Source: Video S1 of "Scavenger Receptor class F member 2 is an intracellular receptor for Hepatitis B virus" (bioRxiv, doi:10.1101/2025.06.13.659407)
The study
The authors work with HepG2-NTCP cells, a human liver-derived line carrying the HBV cell-surface receptor NTCP, and ask what part the single-pass transmembrane protein SCARF2 plays after the virus binds the cell. They use overexpression, knockdown, binding assays and imaging.

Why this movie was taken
It is the live-cell part of the imaging of SCARF2 during HBV infection. The cells express SCARF2 with a C-terminal GFP tag, and Lamin A/C fused to blue fluorescent protein to mark the nuclear boundary. Blue is taken to be Lamin A/C and white/grey SCARF2-GFP; the colour key is inferred, not printed. The virus itself is not labelled. Single panel. The printed clock runs from 00:00:00 to 03:57:58 (read as h:min:s), 120 frames, so about 2 min apart. The time since virus was added is not stated. The scale bar reads 1.60, with a garbled unit, presumably µm.

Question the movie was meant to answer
Where is SCARF2-GFP relative to the nuclear boundary in HBV-infected cells, and how, if at all, does its position change over time?

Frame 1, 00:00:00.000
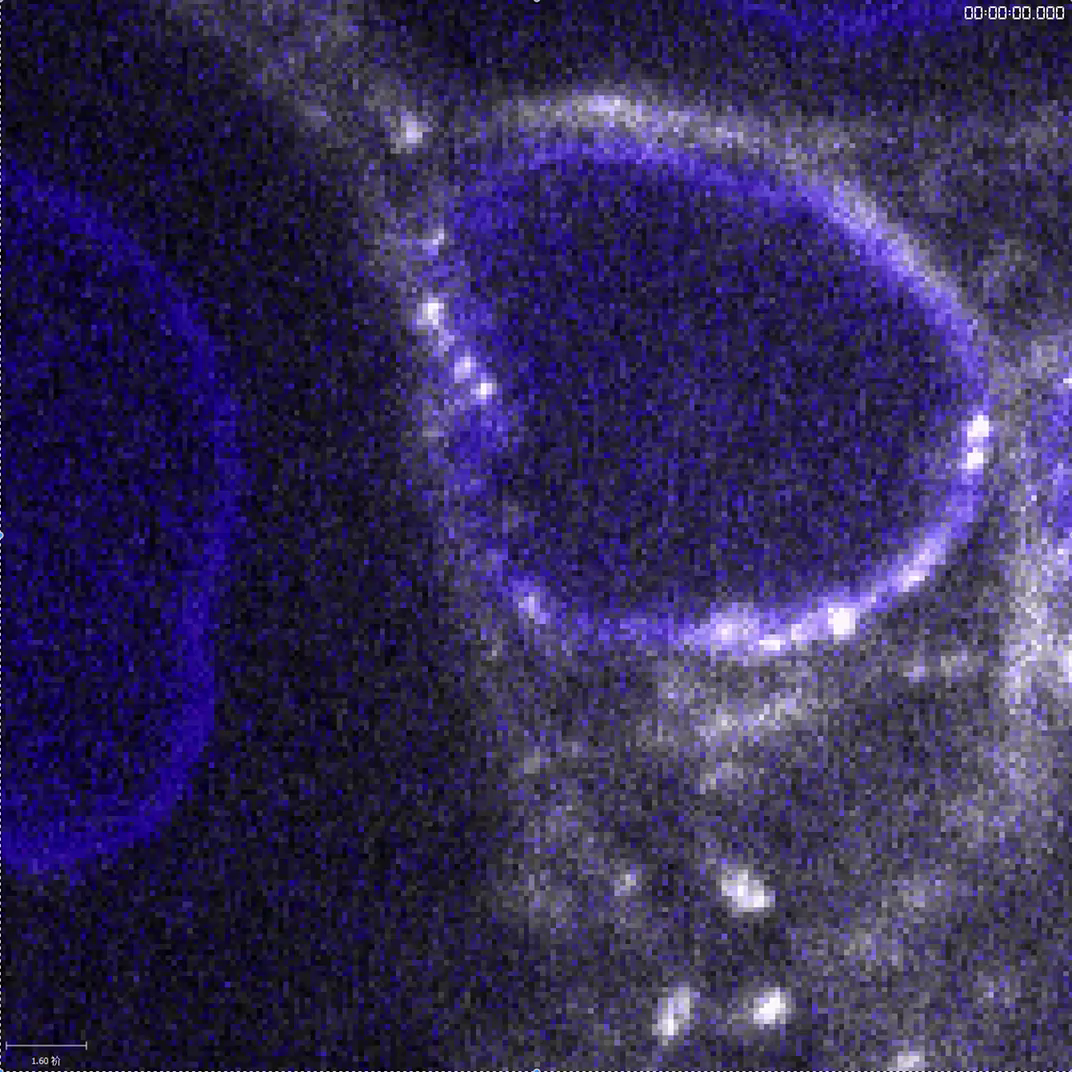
HBV reaches a hepatocyte through NTCP, is taken up by endocytosis, passes through Rab5 and Rab7 endosomes, and its capsid must then reach a nuclear pore to deliver the genome (PMC7563130); this experiment asks where SCARF2 sits along that route. As a single-pass membrane protein, SCARF2 should be made in the ER, whose membrane is continuous with the outer nuclear membrane, and then travel by vesicles to the surface and endosomes. Lamin A/C forms the meshwork beneath the inner nuclear membrane, so it marks the nuclear edge; the pores are not labelled.

At the start of recording, SCARF2-GFP is already concentrated around the central nucleus. Over the top and right side of the nucleus it forms a band just outside the lamina that runs on into the cell edge at the upper left, so it may be plasma membrane pressed against the nucleus as well as perinuclear ER. Elsewhere, bright puncta coincide with the lamina, though light microscopy cannot tell which side of the envelope they occupy. The nucleoplasm holds no distinct SCARF2 structures above the noise. The cytoplasm contains hazy, ER-like signal and several larger bright bodies, probably endosomes, lysosomes or Golgi-derived carriers. The neighbouring nucleus has a clear lamina but almost no SCARF2 around it, so that cell probably expresses little, and the rim signal is not simply lamin bleed-through. Because virus is unlabelled and there is no uninfected comparison, this frame cannot show that infection put SCARF2 there.

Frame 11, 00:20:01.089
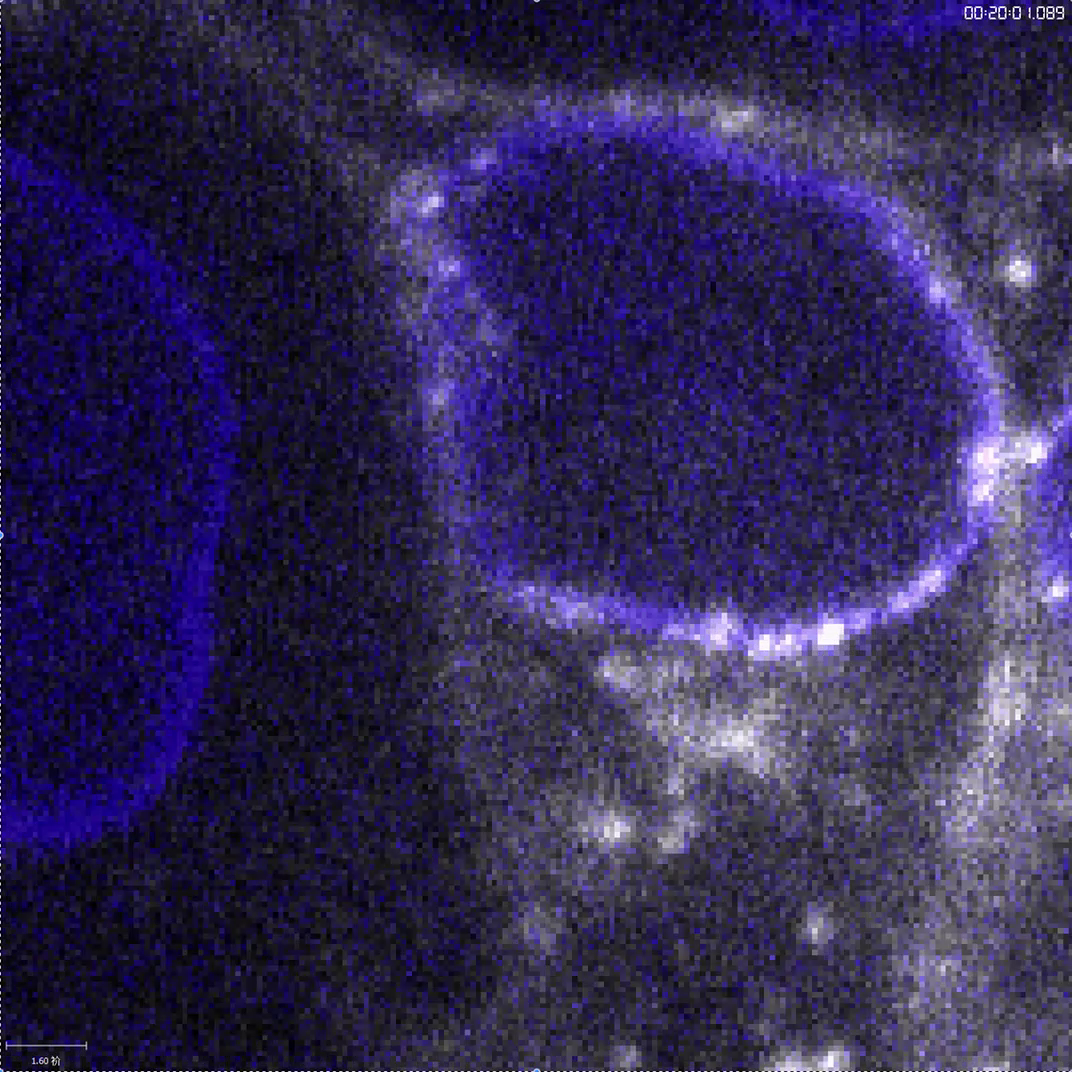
SCARF2-GFP now separates into two populations by how it moves. At the envelope, the bright spot on the cytoplasm-rich underside of the nucleus stays at nearly the same lamina position throughout the 20 minutes. The pair facing the right-hand neighbour stays distinct for about 10 minutes, then blurs into one patch that holds the same place. This SCARF2 is probably held in envelope or ER membrane, at pores, or in compartments tethered to the envelope. The larger cytoplasmic bodies rearrange between frames about 2 minutes apart, as expected of endosomes or lysosomes carried along microtubules.

One large bright body sits against the underside envelope at 8 to 10 minutes, among the brightest SCARF2 bodies to touch it. By 12 minutes only a smaller spot remains nearby, and at 14 minutes a bright body lies about 2.6 µm deeper in the cytoplasm. That could be brief contact and departure, but the sampling is too sparse to identify them as one body. A compact spot, the leftmost of three on the underside, is distinct from 14 minutes about 1 µm from where the body touched. It could be material left behind, although diffuse SCARF2 already marked that place at the start.

The indented left flank of the nucleus smooths out and its row of puncta fades, while the nuclear cross-section grows by about a tenth, through nuclear reshaping or a focus shift. The nucleoplasm gains no distinct SCARF2 structures, so there is no evidence yet of nuclear entry.

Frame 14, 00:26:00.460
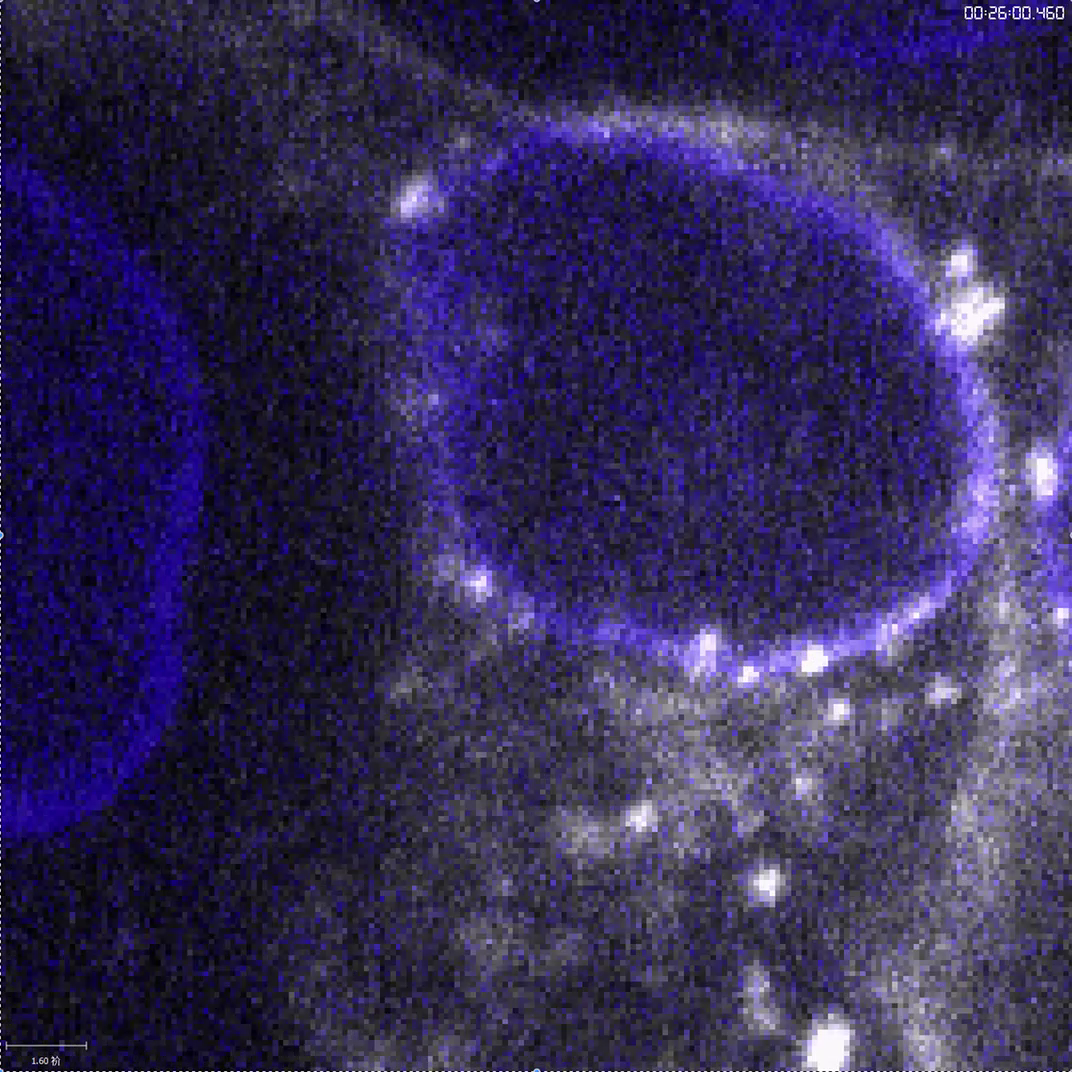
The envelope and the motile SCARF2 carriers now meet more closely, while part of the envelope pool fades. The bright spots on the cytoplasm-rich underside persist and shift with the lamina as the nuclear edge moves slightly, which supports physical attachment to envelope or ER membrane. One straddles the lamina and leans slightly inward, but this is too close to the resolution limit, or to a small envelope fold, to call nuclear entry.

On the flank facing the right-hand neighbour, the patch left by the paired spots still marks its place at 24 minutes and has faded to a diffuse rim by 26, with a bright body beside the neighbour's lamina. Just above, small bodies wander near the envelope, then by 26 minutes a bright cluster abuts it. Carriers probably converged there along microtubules, though arrival from another focal plane is equally possible, and this close to the border some may belong to the neighbouring cell. Contact does not show fusion or cargo transfer, and the nucleoplasm still shows no clear SCARF2 accumulation.

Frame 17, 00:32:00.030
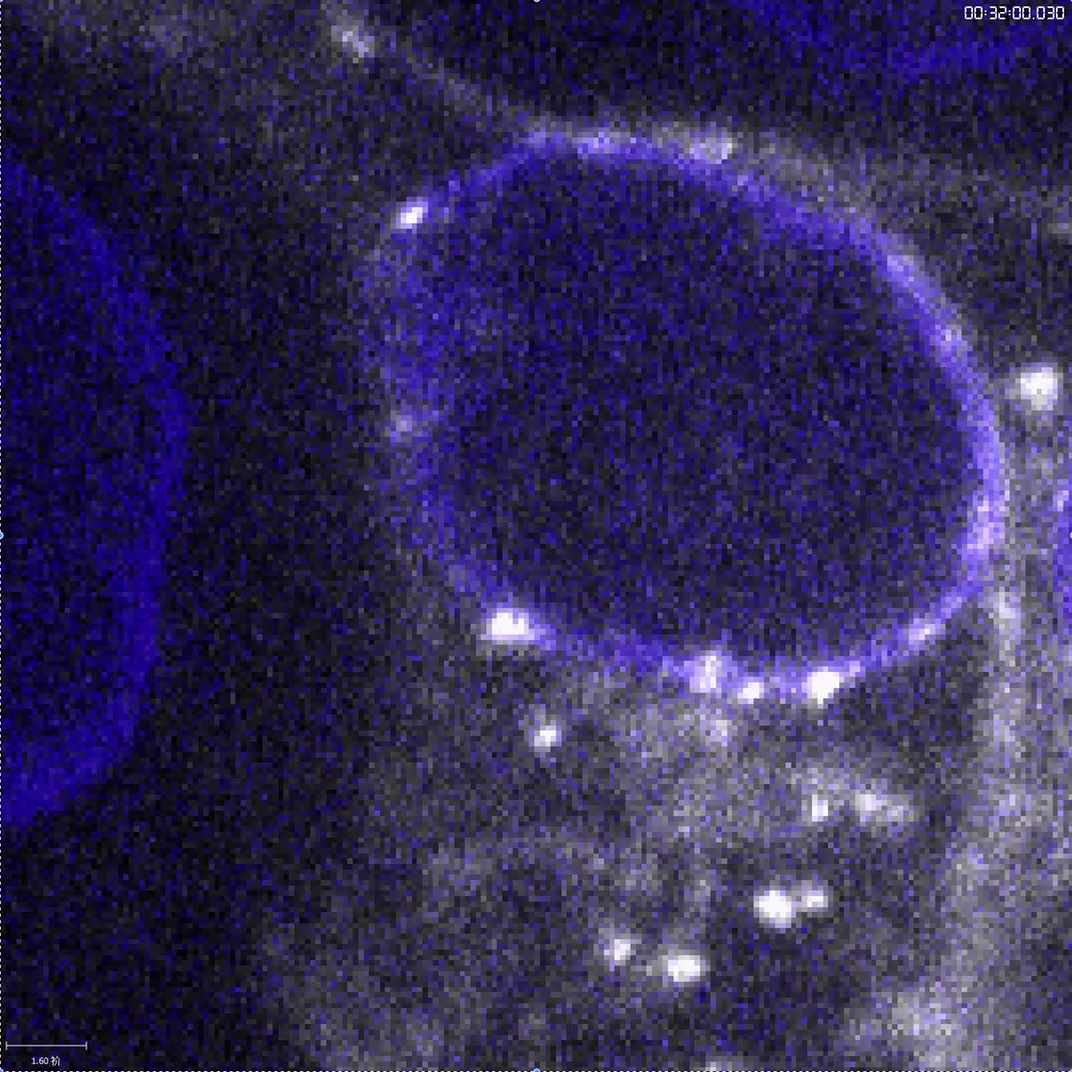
The envelope keeps an anchored SCARF2 pool while carriers turn over beside it within minutes. Three spots on the cytoplasm-rich underside hold nearly the same spacing as the nuclear edge shifts slightly, strengthening the case for physical attachment. The one leaning inward advances no further, which fits a fixed envelope site or small fold better than passage into the nucleus.

The cluster touching the right flank has gone by 28 minutes, leaving a thin SCARF2 rim, so that contact was brief or the bodies left the focal plane. Beneath the middle anchored spot, a body comes close at 28 to 30 minutes, then only a fainter one remains. At the lower-left corner, the envelope spot dims by 30 minutes and a larger, brighter body sits there at 32, perhaps a carrier docking from the nearby cytoplasm. No frame resolves fusion or cargo transfer, and the nucleoplasm still gains no distinct SCARF2.

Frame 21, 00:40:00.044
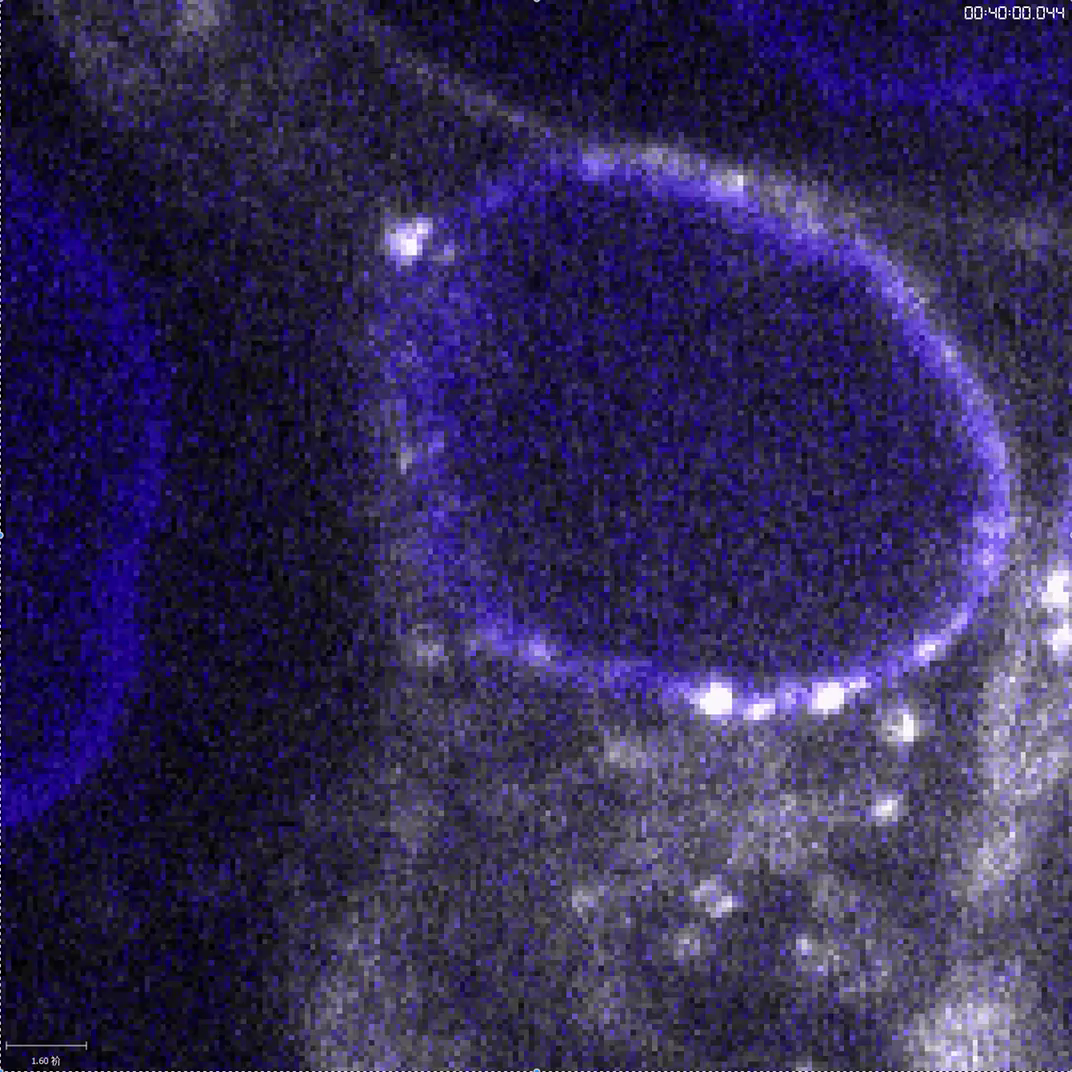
The envelope pool holds still while carriers visit it briefly and leave. The three anchored SCARF2 spots on the underside keep their spacing for another 8 minutes. The left one, which had leaned inward, is compact and centred on the lamina from 34 minutes, which further weakens nuclear entry.

At the lower-left corner, the bright body I suggested was docking did not stay. It is off the lamina at 34 minutes, a bright body touches again at 36, sits just outside at 38, and has gone by 40, leaving a faint spot on the lamina. This looks like repeated contact without lasting capture, by one carrier or several.

The deeper bright bodies disperse or leave the focal plane, while another brightens just below the right end of the anchored group. The upper-left envelope spot is larger and two-lobed at 40 minutes, perhaps because a carrier has joined it. The nucleoplasm still shows no distinct SCARF2 accumulation.

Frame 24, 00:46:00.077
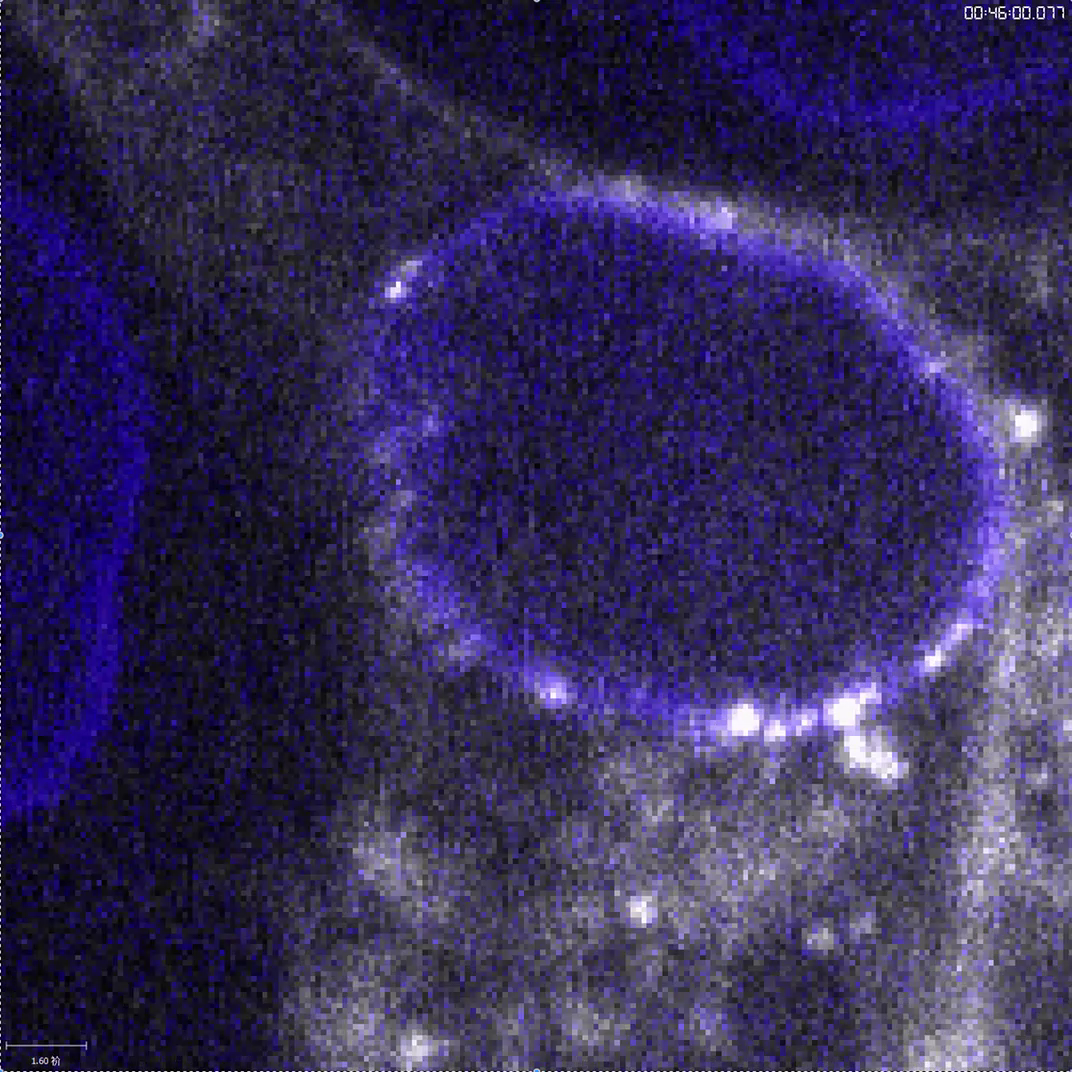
A SCARF2 carrier is now in contact with one of the anchored envelope sites, the closest pairing so far. The body below the right anchored spot at 40 minutes is gone from there by 42. That spot swells at 44 minutes, and by 46 an elongated body about 1 µm long extends from it into the cytoplasm. This could be a carrier docking, one pulling away, or a membrane tubule joining the two; 2-minute sampling cannot tell, and overlap in depth could mimic contact.

The anchored spots travel with the lamina as the nucleus shifts and changes shape slightly, again supporting attachment. A weaker spot further left on the underside brightens. The two-lobed upper-left spot shrinks to a small streak along the lamina, so any joining carrier did not add lasting SCARF2 there.

The left flank shows short SCARF2 streaks among an uneven lamina, probably folds of a tilted envelope. The nucleoplasm still gains no distinct SCARF2.

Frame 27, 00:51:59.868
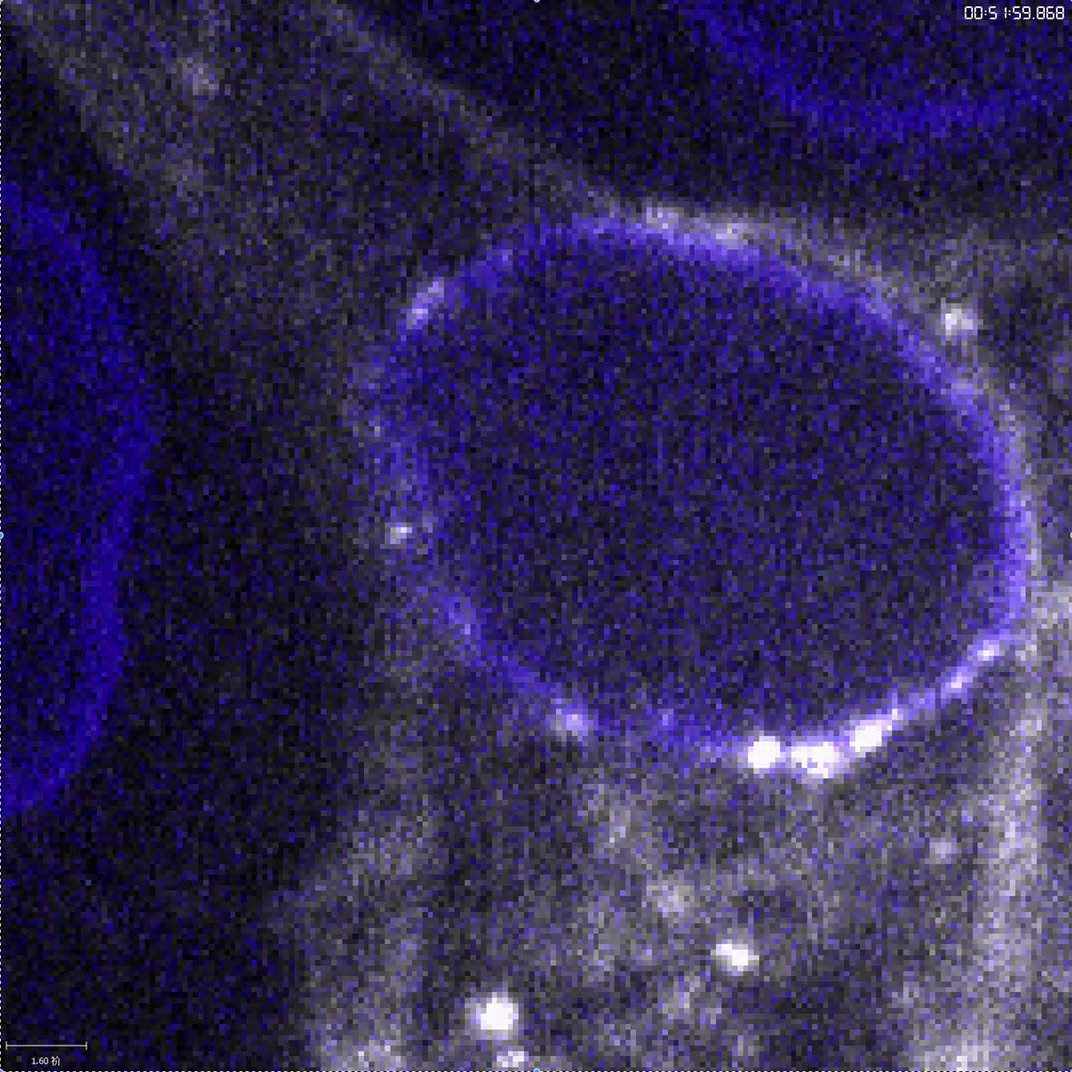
The envelope contact resolves quickly, and one anchored site then gains SCARF2. The elongated body at the right anchored spot is gone by 48 minutes, leaving that spot bright and a small remnant beside it. A similar small body lies progressively farther from the nucleus at 50 and 52 minutes, so part of the carrier may have departed, though the rest could have merged, spread along the envelope or left focus.

By 50 minutes the middle spot is much brighter, with a bulge toward the cytoplasm, and at 52 it is a broad patch along the lamina. Its centre has also shifted toward the right spot, which suggests that another SCARF2 body settled there or that membrane-bound SCARF2 slid along the envelope. This qualifies my earlier picture of three fixed sites: the outer two keep their spacing as the nucleus shifts, but the middle one is dynamic. Two frames do not prove lasting capture or fusion, and the nucleoplasm still gains no distinct SCARF2.

